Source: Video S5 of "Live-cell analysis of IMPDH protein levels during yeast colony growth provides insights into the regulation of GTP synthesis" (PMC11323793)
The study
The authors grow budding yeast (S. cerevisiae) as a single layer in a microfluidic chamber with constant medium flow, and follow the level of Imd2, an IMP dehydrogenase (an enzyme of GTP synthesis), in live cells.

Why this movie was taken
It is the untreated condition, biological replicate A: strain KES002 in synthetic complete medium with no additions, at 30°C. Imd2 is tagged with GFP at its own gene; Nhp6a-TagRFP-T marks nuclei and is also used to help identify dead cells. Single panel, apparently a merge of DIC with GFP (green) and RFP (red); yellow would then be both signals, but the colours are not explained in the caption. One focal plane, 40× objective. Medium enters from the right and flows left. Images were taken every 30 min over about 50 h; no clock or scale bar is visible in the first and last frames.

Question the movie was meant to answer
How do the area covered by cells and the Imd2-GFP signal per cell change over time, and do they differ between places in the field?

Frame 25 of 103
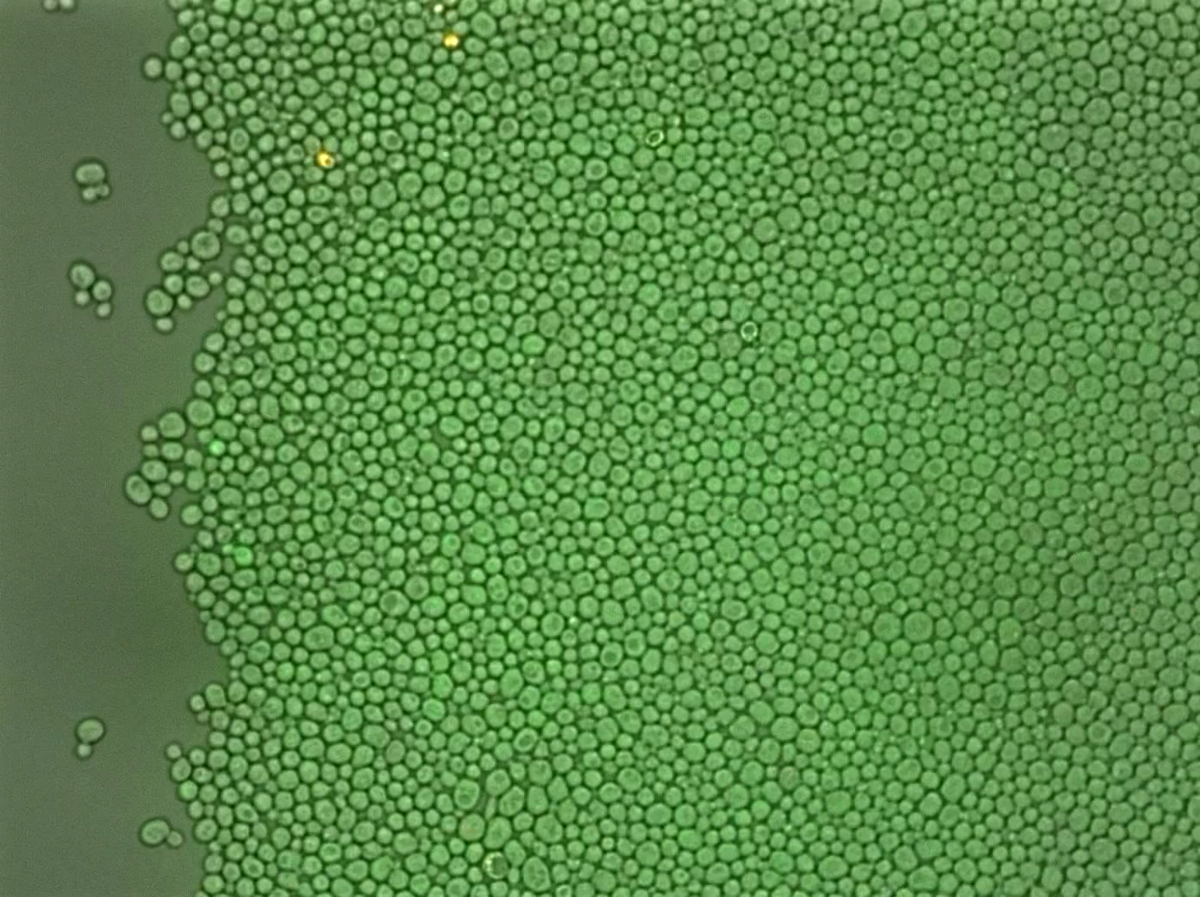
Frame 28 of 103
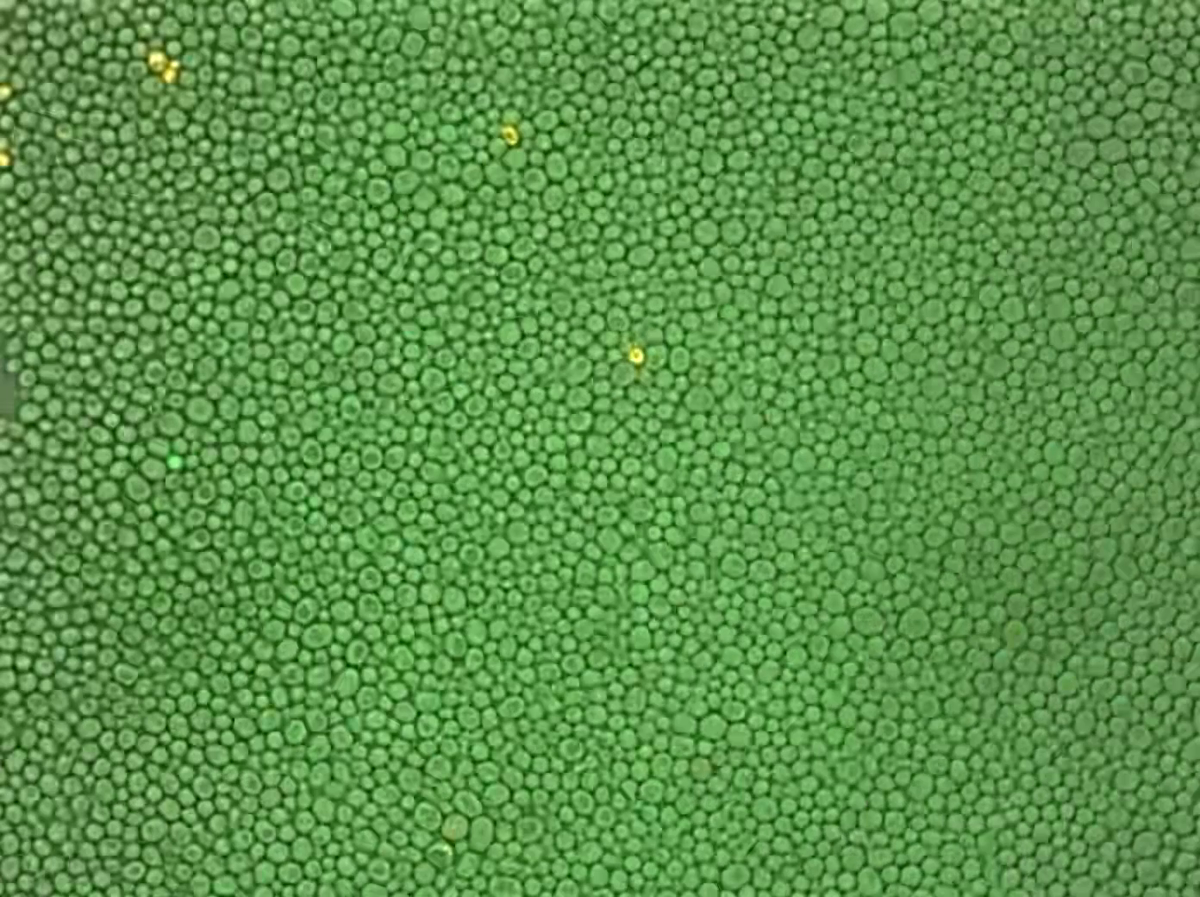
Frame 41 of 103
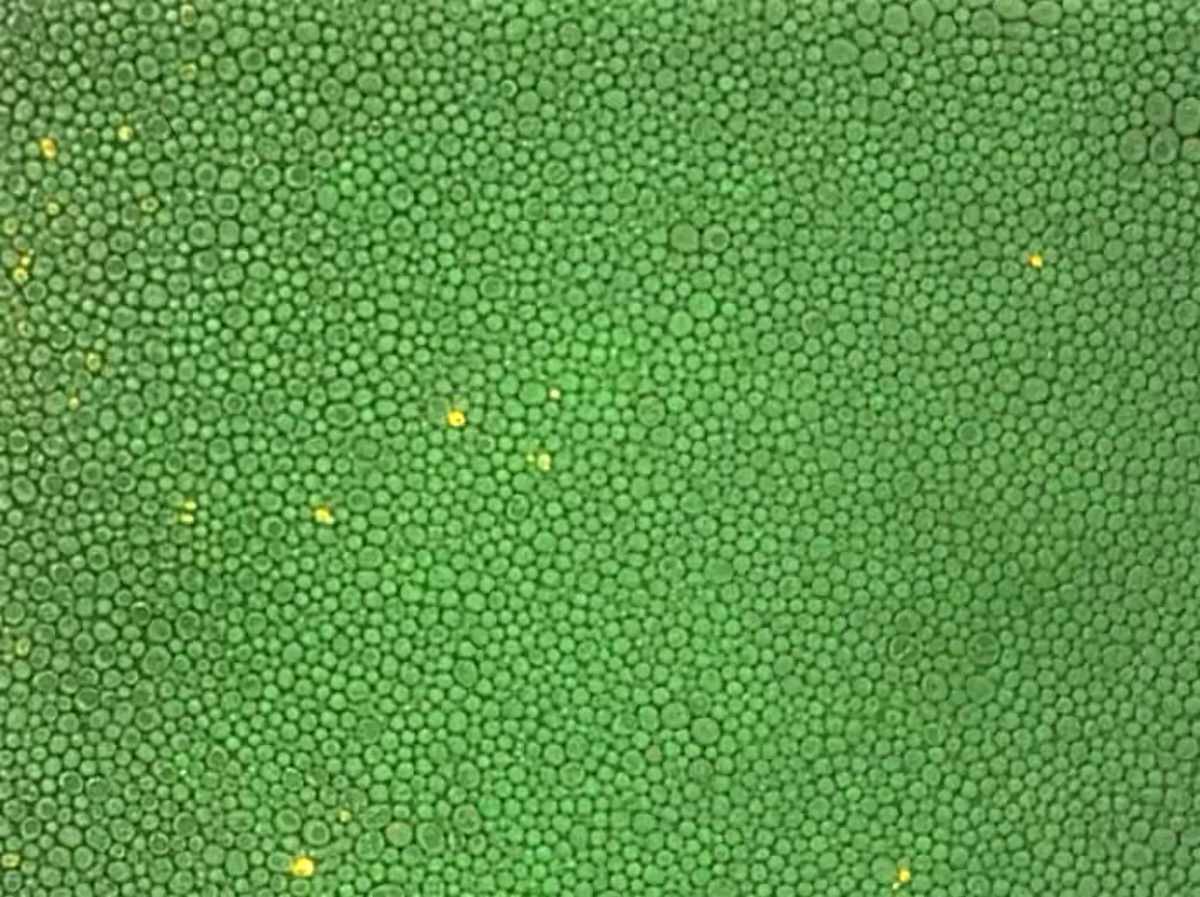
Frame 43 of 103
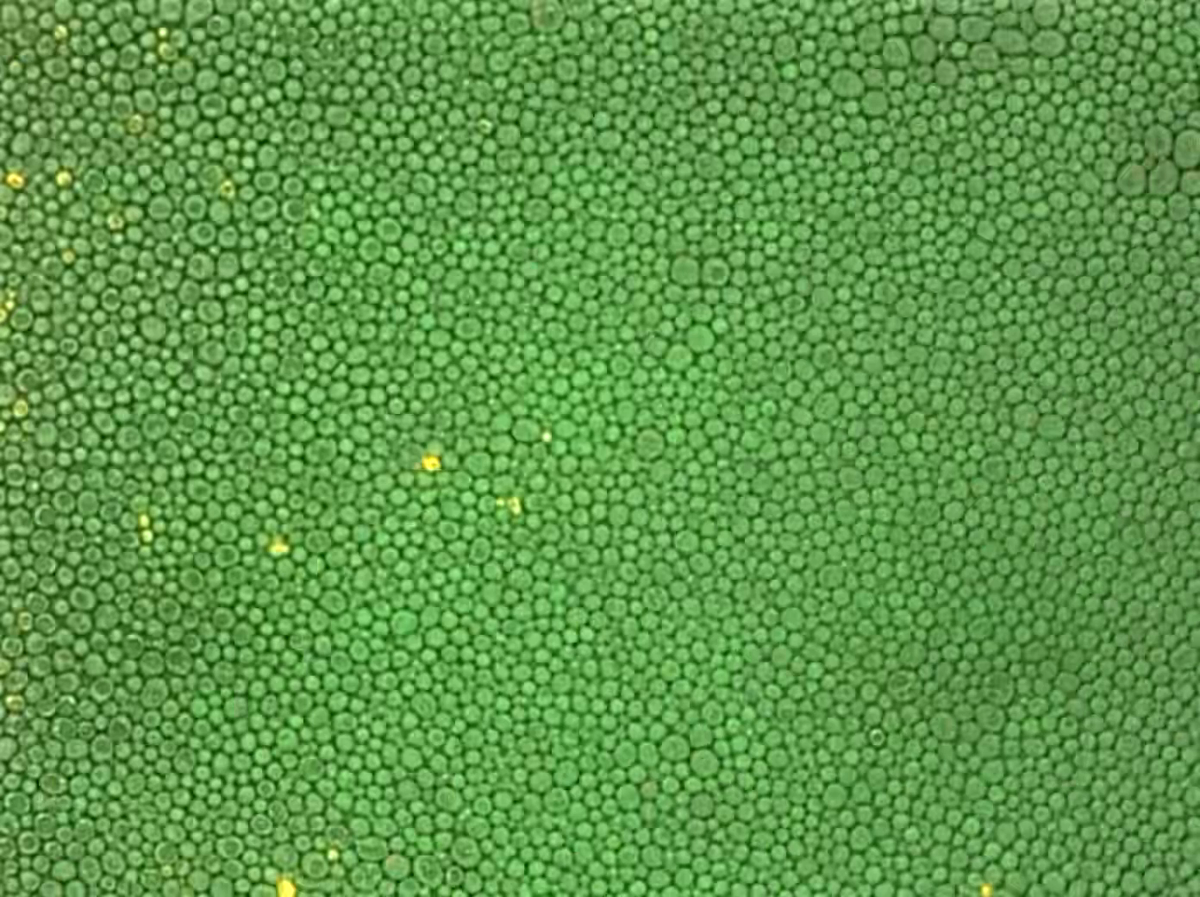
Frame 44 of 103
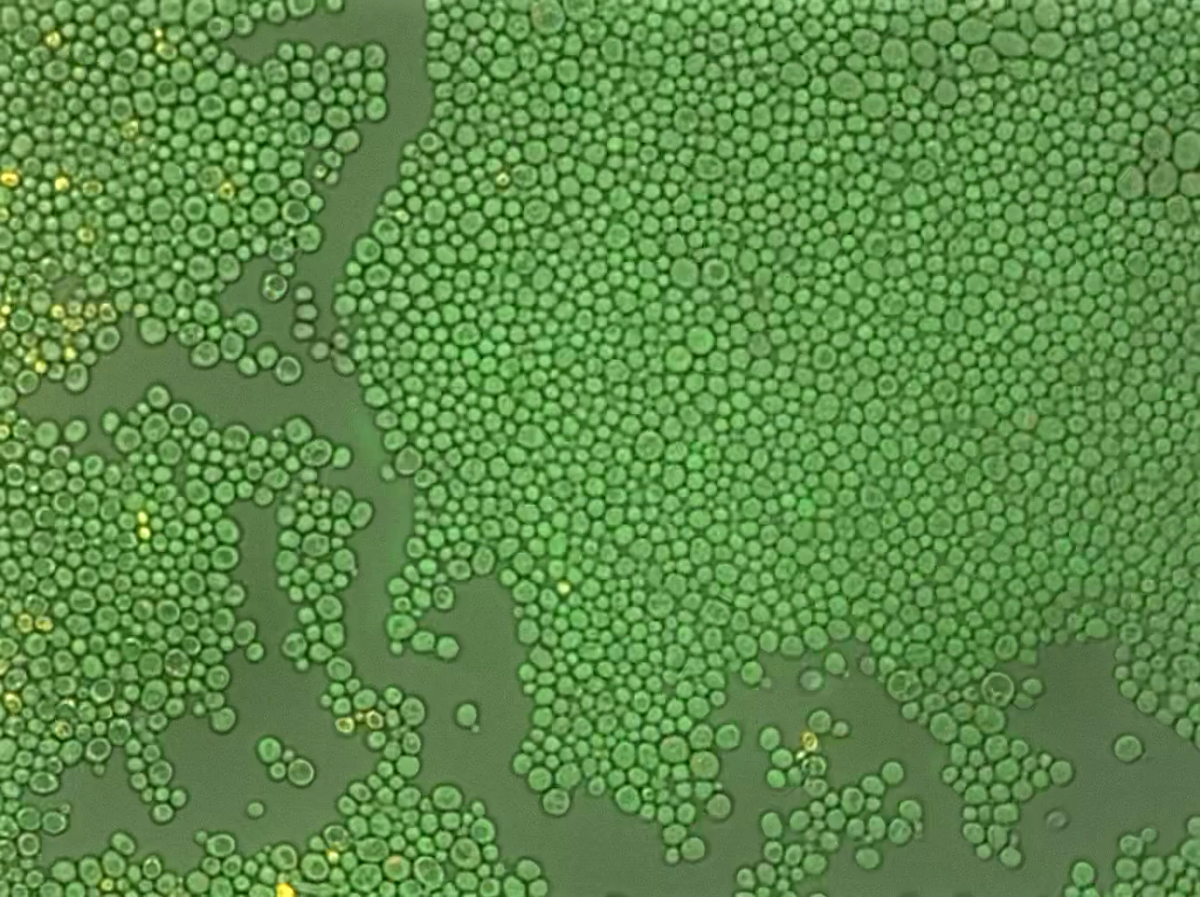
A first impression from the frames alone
Imd2-GFP rises in untreated crowded yeast and forms a gradient away from fresh medium. Seen: the sheet becomes brighter than isolated cells and keeps brightening up to frames 41-43. Later it stays brighter away from the inlet. My earlier notes found a guanine-treated sheet low and nearly even along the flow, so packing and illumination explain only part of this. Established: low GTP induces IMD2. Inference: upstream cells deplete guanine precursors or condition the medium, so guanine-nucleotide supply differs with position without any drug.

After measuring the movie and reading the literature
Crowded yeast make more Imd2 far from medium
In two of two long movies of untreated yeast packed in a single layer, cells far from the fresh-medium inlet come to glow about 1.6 times as brightly for the GTP-making enzyme Imd2 as cells near it, while one guanine-fed field shows no such pattern for its first 16 packed hours; the source paper largely explains this already.

What could not be tested: there is no constitutive-GFP strain, no reversed flow and no GTP measurement among these movies, so the cause stays inferred.

Yeast fill this chamber as a single layer from the inlet side. The question is whether Imd2 rises with crowding and then differs by distance from fresh medium, with no drug present.

Both are seen. I measured green excess over the grey DIC image in about 3,000 cells per packed frame, leaving out red-bright dying ones. Sparse cells sit near 15 units, the sheet interior near 42. After confluence the field gains only about 5% by frame 43. Until then brightness is a mid-field hump. The gradient comes later than the first reader thought: the far-to-near ratio is 1.01 at frame 29, 1.06 at 43, 1.38 at 52 and 1.65 at 61; 0, 1, 6 and 6 of 6 horizontal bands exceed 1.1 at frames 29, 43, 53 and 61.

It repeats in the one other full-length untreated field, at 1.59-1.69 by 8.5-12.5 hours after confluence, where a strict red cutoff changes nothing. In the one guanine field the ratio stays at 0.90-1.00 for 16.5 hours, then reaches 1.2-1.3. In the one MPA field it reaches 1.78.

Several results go against a simple reading. The sheet-to-sparse contrast is about as large with guanine, so it is no evidence of guanine shortage. Late gradients in both untreated fields shrink under a strict red cutoff. In this movie the gradient appears only after the frame-44 rupture, though the other field had none. The attenuator mutant also rises with crowding, guanine or not.

The best explanation is limited nutrient access, lowering guanine nucleotides and inducing IMD2. Consumption by upstream cells, blocked flow and slower dilution by growth are not separated, and depletion of guanine precursors is inference.

The paper plots the rise in this same field with its guanine comparison, maps the dimmest cells, mostly at the inlet edge, describes a moving wave under MPA, and states that Imd2 correlates with density and distance from the nutrient source. Nutrient gradients in yeast monolayers are known. What is left is an untreated profile over time. I do not claim a drug-free wave, and my doubt about the rupture, that edge dimming is partly lost neighbour light, was left undecided: no cell within 30 pixels of the gap could be matched across it.

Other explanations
1. Illumination. For: a static hump of about +10% with dim edges. Against: the ratio changes in place from 1.0 to 1.65. About 5% as main cause of the gradient; shapes the early hump.
2. Neighbours' out-of-focus light. For: the dimmest 1% of sheet pixels reach 41 of a median 50; front-edge cells are dim also with guanine. Against: both ends are packed alike when the gradient exists. Large for sheet-versus-sparse, about 5% for the gradient.
3. Dying-cell fluorescence. For: strict red cutoff lowers late ratios in both untreated fields; guanine gets a weak late gradient. Against: replicate B is unchanged by the cutoff at 4.5-12.5 h (1.52/1.52, 1.65/1.65, 1.74/1.73). About 40% as a sizeable part of the late gradient; about 5% as the whole.
4. Frame-44 rupture. For: main ratio goes 1.06 to 1.38 between frames 43 and 52. Against: replicate B has the gradient with no rupture. About 10% as main cause.
5. Slower dilution of stable protein in slow-growing cells. Not tested; guanine could act through growth. About 20% as contributor.

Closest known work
PMC11323793 (source, opened): same movie, same rise, same explanation, density/distance correlation stated; the moving spatial pattern is described only under MPA and no untreated profile is plotted. This is the nearest paper; what is left as new is that untreated profile.
PMC6624017 (opened by passages): yeast monolayers make stable glucose gradients with position-dependent hexose transporters, and amino acids at SC level can limit growth; other genes, dead-end chambers, no Imd2 in the passages read.
PMC13220337 (opened by passages): single-cell IMD2 expression on CellASIC plates, cites the source for the density/guanine result; no position gradient in the passages read.

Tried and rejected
Whole-pixel column medians replaced by cells. The detector also marks halo points beside isolated cells, filtered by signal and gap mask, so sparse-cell values are approximate. Absolute comparison between movies rejected (backgrounds 13-30). Flat-fielding by the just-confluent guanine sheet assumes it is uniform; raw ratios agree. Cell bootstraps understate error because neighbours are alike, hence the six-band count, in which bands of one field are still not independent replicates. Strict red cutoff leaves too few far cells in the main movie from 20.5 h. My earlier reading of a drug-free wave in both fields is withdrawn. The 10-14% fall seen by position in the right sheet was not seen in matched cells beyond 120 px (1.00, 79 cells), so it is not claimed. Other literature searches found no further Imd2 position gradient.

